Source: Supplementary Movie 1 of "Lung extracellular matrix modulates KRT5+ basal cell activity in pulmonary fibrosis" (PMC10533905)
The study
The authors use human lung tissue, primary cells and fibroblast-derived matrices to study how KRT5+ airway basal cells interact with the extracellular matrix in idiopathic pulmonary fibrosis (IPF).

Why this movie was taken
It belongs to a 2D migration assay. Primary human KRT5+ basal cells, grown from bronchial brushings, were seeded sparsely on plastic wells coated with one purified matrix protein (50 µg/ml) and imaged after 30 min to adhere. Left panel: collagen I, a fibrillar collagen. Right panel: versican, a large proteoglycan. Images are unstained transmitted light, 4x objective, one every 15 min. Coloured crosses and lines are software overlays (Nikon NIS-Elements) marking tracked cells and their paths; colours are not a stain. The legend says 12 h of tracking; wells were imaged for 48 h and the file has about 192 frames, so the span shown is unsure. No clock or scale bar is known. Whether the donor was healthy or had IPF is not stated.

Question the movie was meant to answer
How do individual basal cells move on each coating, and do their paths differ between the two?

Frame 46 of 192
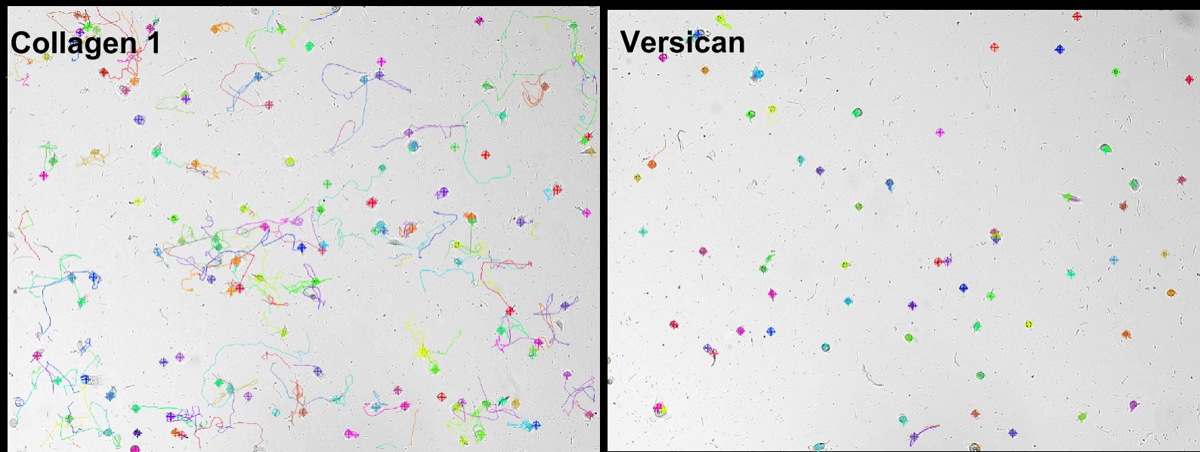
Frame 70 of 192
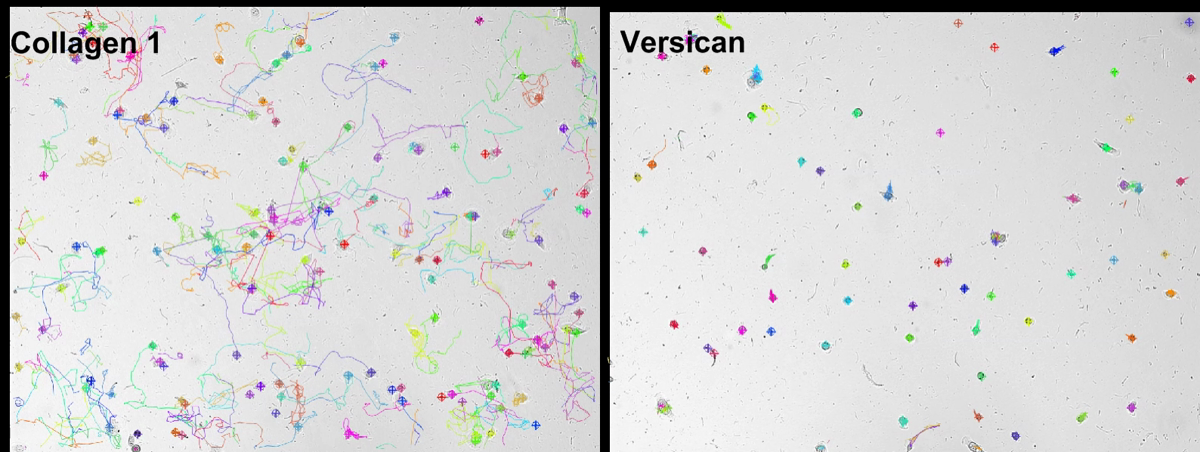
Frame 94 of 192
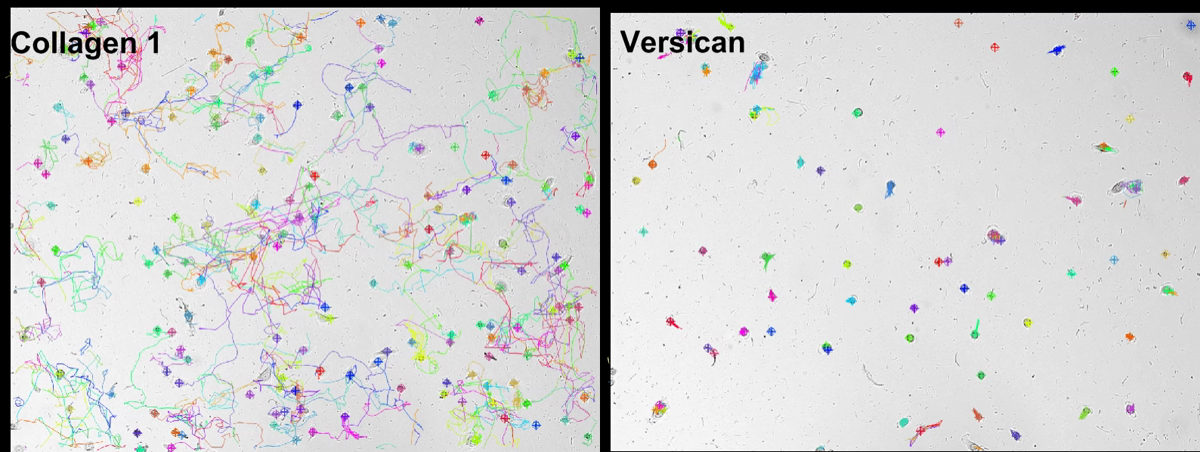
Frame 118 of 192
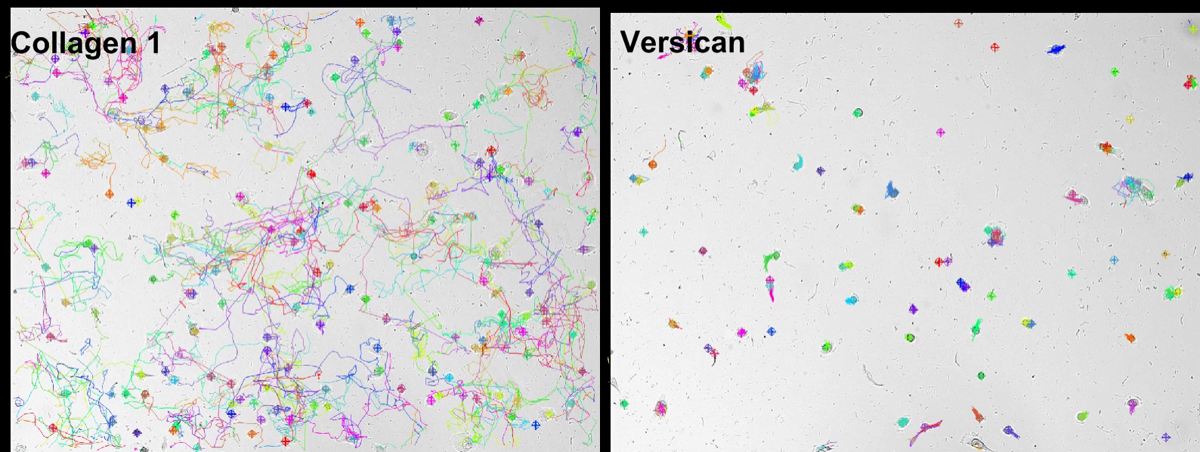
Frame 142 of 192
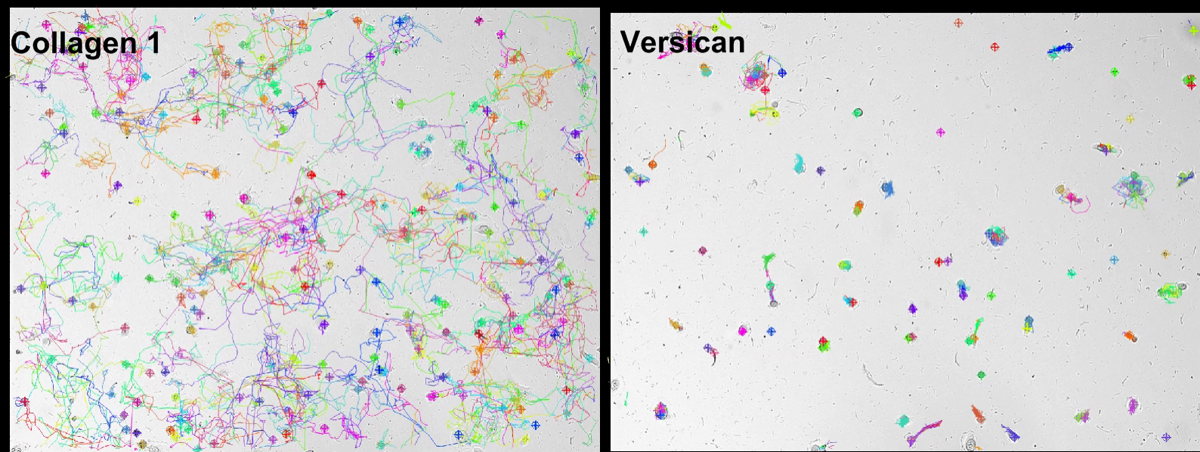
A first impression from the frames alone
Single cells on versican shuttle on fixed one-dimensional lines for many hours, as if confined to a self-made track. Frames: the bottom cell's path is a narrow line by about frame 46, is retraced many times, and still covers nearly the same strip at frame 192. Other cells draw similarly thin lines in different orientations. Weak adhesion alone should give stillness or irregular slipping, not repeated reversal along one strip. Established: some epithelial cells modify the surface they cross and later prefer that footprint. Inference: a cell on a poorly adhesive coating can only grip ground it has already conditioned, so versican may expose a spatial memory that collagen hides. Scratches or gaps in the coating are the main alternative.

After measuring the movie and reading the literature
Lung cells pace back and forth on lines
On a versican coating, a few airway basal cells run back and forth for many hours along narrow strips, and one cell entered the strip its neighbour had left; whether the cells made these strips is untested.

No stain, reseeding or picture of the empty coating exists, so whether the cells make their own tracks cannot be decided from this file.

The shuttling itself is real. On versican, the cell near the bottom edge runs along one shallow arc about 45 px long, five to six cell widths, and turns 26 times between frames 27 and 140; a neighbour turns 14 times on a second line. Scatter about each arc is under 2 px, the sampled frames show the bottom cell on its strip, and drift is too small to cause it. The first reader overstated two points. The cell leaves at about frame 149; only the drawing persists. And lines are rare, 4 of 54 patches at frame 140. What sets versican apart from collagen is turning back: 52% against 13% of steps, in one field each.

One event suggests that the cue lies in the surface. The blue cell abandons its line, then the orange cell enters it, runs to its far end, turns, goes home and later returns to the same end. I lowered its weight after further tests. Going straight on from its entry heading would have kept the cell within 0.6 to 3.3 px of the line anyway, and the bottom line, once vacated, was almost unused. So takeover is 1 of 2 vacated lines.

Two more results speak against a slowly built track: the bottom line reached 40 of its 47 px by frame 31, and its swing did not grow. Blue and orange swings did grow. A faint scratch or coating gap remains open: contrast before arrival was at the 84th and 88th percentiles of random placements for the two lines, not significant, and a faint mark would be missed.

Versican may not matter. In the paper's Fig. 7, cells in uncoated wells also show low displacement and straightness, with speed not lower than on collagen I. That fits cells that move but keep turning back on any surface with poor grip.

The paper already says that cells on versican are restricted and oscillate in a fixed position and plots the restriction in Fig. 3. I found no mention of lines, retracing or takeover. The proposed mechanism is known: epithelial cells on printed lines bounce between the edges of their fibronectin- and laminin-containing footprint (PMC8257581), and keratinocytes leave laminin-332 on their trails (PMC3341393). What is left is a possible new case in primary airway basal cells, two measured, without a printed line. I put the footprint at about 48% and a pre-existing guide at about 30%.

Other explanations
1. Faint scratch, fibre or coating gap present before the cells, about 30%. For: bottom line nearly full length within about 11 frames; orange line, link and blue line form one smooth curve; a second cell using it fits equally. Pre-arrival contrast is above average on both lines, though not significantly: bottom 84th percentile (2.28; null 1.51 +/- 1.38), blue 88th (2.59; null 1.48 +/- 1.30). Link untestable (13 px). Against: a visible debris arc scores 25.9; some lines lengthen gradually. A faint mark or protein gap would be missed. 
2. Intrinsic polarity oscillator without memory, about 15%. For: bottom half-period CV 0.39, weak amplitude-period link. Against: does not by itself give one fixed arc or a takeover with the same end point. 
3. Contact between cells, about 5%. Blue and orange meet at frame 146, which may explain departures. Against: bottom cell turns at its right end with no cell near. 
4. Drift, overlay or tracker artefact, about 2%: rejected by checks. 
SEPARATE POINT ON CAUSE: versican may contribute nothing. In the paper's own Fig. 7d-f, cells in uncoated wells also show low displacement and straightness, with speed not lower than on collagen I (also Supplementary Fig. 7). So 'poorly adhesive or bare plastic' explains reversal without anything special to versican.

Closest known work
PMC8257581 (opened by passages), d'Alessandro et al. 2021: MDCK and Caco2 cells on printed fibronectin lines run at near-constant speed between slowly separating virtual walls; footprints contain fibronectin and laminin; reseeded cells on conditioned substrate travel farther; 2D surfaces tested too. RPE1 cells oscillate without growing amplitude, leaving another origin open. Same: turning back at the edge of visited ground. Left as new here: primary airway basal cells; narrow paths without a printed line (2 cells measured); one takeover of a vacated line by an identified neighbour. 
PMC3341393 (opened by passages): migrating keratinocytes deposit laminin-332 on their trails; cell-deposited matrix supports adhesion and suppresses migration. Same: a trail is laid. Differs: no shuttling in the passages read. 
Abstracts only: PMC5695906 (fly hemocyte laminin streaks), PMC11081864 (LAMA3 and airway basal cell adhesion), PMC13743076 (oscillating confined keratinocytes).

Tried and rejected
First bottom-cell tracker jumped to the turquoise neighbour (ratio 1.7); masked version used. Line shape over 20 frames is not enriched on versican. Amplitude/half-period test did not separate footprint from oscillator; orange turns about every 2 frames and is undersampled. Bottom-cell swing fell from 36.2 to 31.3 px between halves, against a growing track. Distance of all new colour to old lines near the takeover was uninformative (median 4.2 px). Rotation test for the takeover was too lenient: straight continuation does nearly as well. Reuse of the bottom line: not found beyond one brief visit. Link contrast: too few pixels. Detector speed (3.3 and 3.4 px/frame) is biased to moving cells and not used.

